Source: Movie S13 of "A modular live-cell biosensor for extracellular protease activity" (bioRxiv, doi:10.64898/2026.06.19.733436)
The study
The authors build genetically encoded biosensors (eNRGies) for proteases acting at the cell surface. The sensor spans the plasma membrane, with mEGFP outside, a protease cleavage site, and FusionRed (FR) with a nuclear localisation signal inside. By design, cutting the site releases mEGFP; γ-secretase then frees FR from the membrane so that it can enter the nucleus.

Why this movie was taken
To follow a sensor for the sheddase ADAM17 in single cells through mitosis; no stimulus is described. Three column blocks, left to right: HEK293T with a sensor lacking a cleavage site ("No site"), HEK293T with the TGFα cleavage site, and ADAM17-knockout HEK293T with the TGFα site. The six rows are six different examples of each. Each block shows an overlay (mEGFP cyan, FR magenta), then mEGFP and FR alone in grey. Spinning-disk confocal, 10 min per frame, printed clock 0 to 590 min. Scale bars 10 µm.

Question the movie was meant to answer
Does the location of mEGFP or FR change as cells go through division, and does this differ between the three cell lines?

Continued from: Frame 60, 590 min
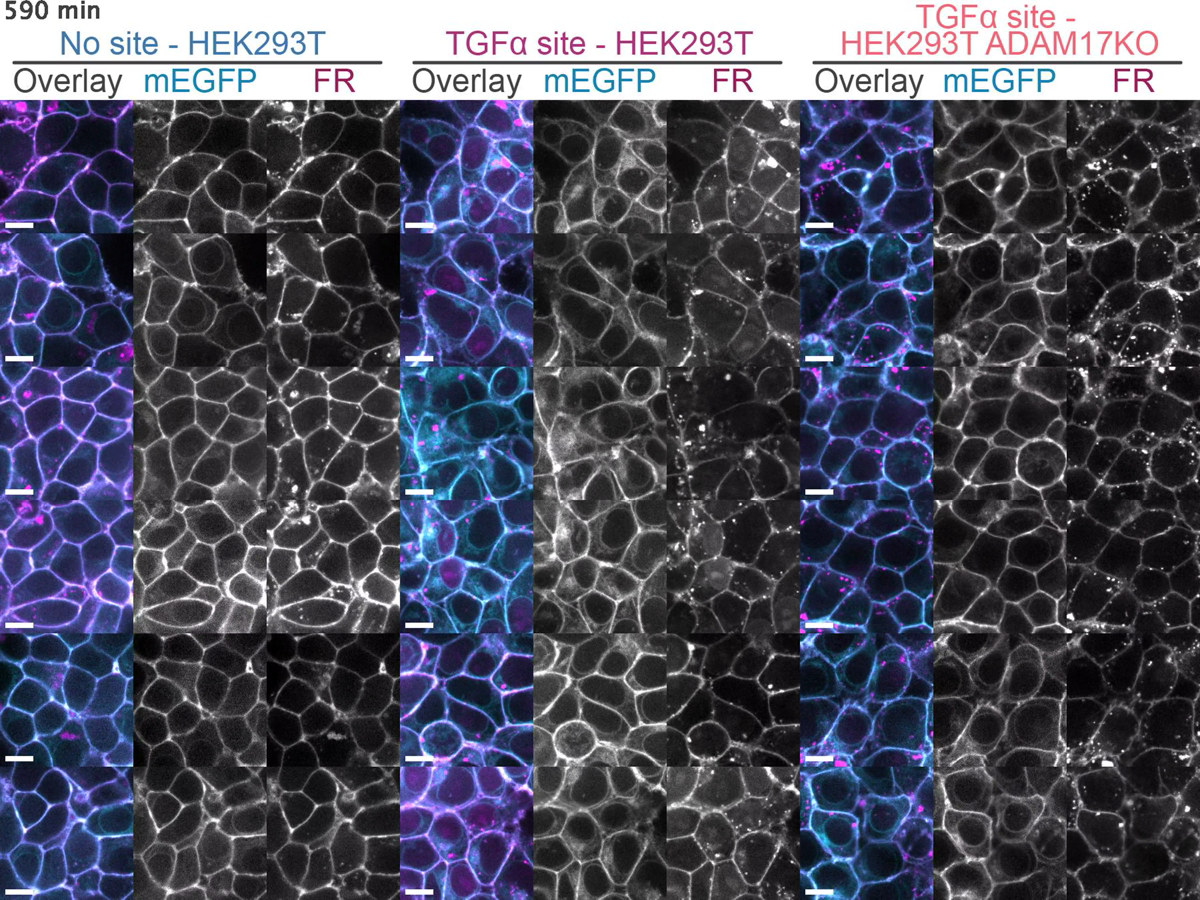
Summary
The uncut sensor holds mEGFP outside and FR inside the plasma membrane. Cleavage at the TGFα site should release mEGFP and let γ-secretase free FR for nuclear import. From 0 min, several wild-type TGFα-site nuclei hold faint FR, whereas most no-site and ADAM17-knockout nuclei are dark, consistent with basal ADAM17 cleavage.

As cells enter mitosis they round up, their nuclear boundary disappears and both labels stay strong at the rim (wild-type second example, 190–200 min; fourth, 270–280 min). ER-like membrane enters the former nuclear area, and soluble FR mixes with cytoplasm. After division, wild-type daughters fill small new nuclei with FR: first and second examples from about 240 min, third from 260, fourth from 320–360, sixth from 350–360. It peaks within about an hour or so and then declines, though traces remain in the fourth at 590 min. Control cells divide throughout (no-site: fourth at 110–120, sixth at 160 and 340–350, second at 210–220, third at 280 min; knockout: second near 60, third at 130–140 and 180, fifth at 240, first at 270, sixth at 320 min), but their new nuclei stay largely dark.

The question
Yes for FR, and the lines differ. In wild-type TGFα-site cells FR goes from faint nuclear signal, to dispersed in mitosis, to brighter daughter nuclei, about 1.3–2 times the mother's level in most divisions. One fifth-example division shows no clear gain. In no-site and knockout cells, FR stays at the surface and in puncta, and nuclear FR remains about a tenth of border brightness before and after many divisions. Accumulation therefore needs the site and ADAM17, not mitosis alone. mEGFP stays mainly on surface and internal membranes in all lines; its release is not visible. Whether ADAM17 cuts more during mitosis is likely but not settled, because smaller daughter nuclei would also concentrate existing FR.

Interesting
1. In the first, second and fourth wild-type examples, diffuse FR in the round mitotic cell stays near the earlier nuclear level, although release into a larger volume should dilute it severalfold. This suggests new soluble FR around mitosis, but unresolved ER membrane or out-of-plane rim light could contribute. Confidence is moderate. Adding an ADAM17 or γ-secretase inhibitor just before mitotic entry, with z-stacks and a histone marker to measure total soluble FR per cell, would test it.

2. Post-mitotic nuclear FR is a pulse. In the third wild-type example it falls to about half within roughly 50–80 min of its peak, and in the fourth to a little over half in 1–2 h, faster than the borders dim. In the authors' washout movie with added TEV protease, FR signal likewise falls after the protease is removed. The fragment probably turns over, so nuclear FR may report recent cleavage; dilution into growing nuclei could help. Blocking the proteasome, or photoconverting a tagged fragment, would separate these.

3. Wild-type TGFα-site cells often show more ER- and Golgi-like sensor relative to the surface, while knockout cells carry many FR-rich puncta. ADAM17 may deplete mature surface sensor; without it, uncut sensor may enter endosomes or lysosomes. I am moderately confident of the difference, less of the cause, since expression varies. Surface labelling, LAMP1 and bafilomycin would test this.

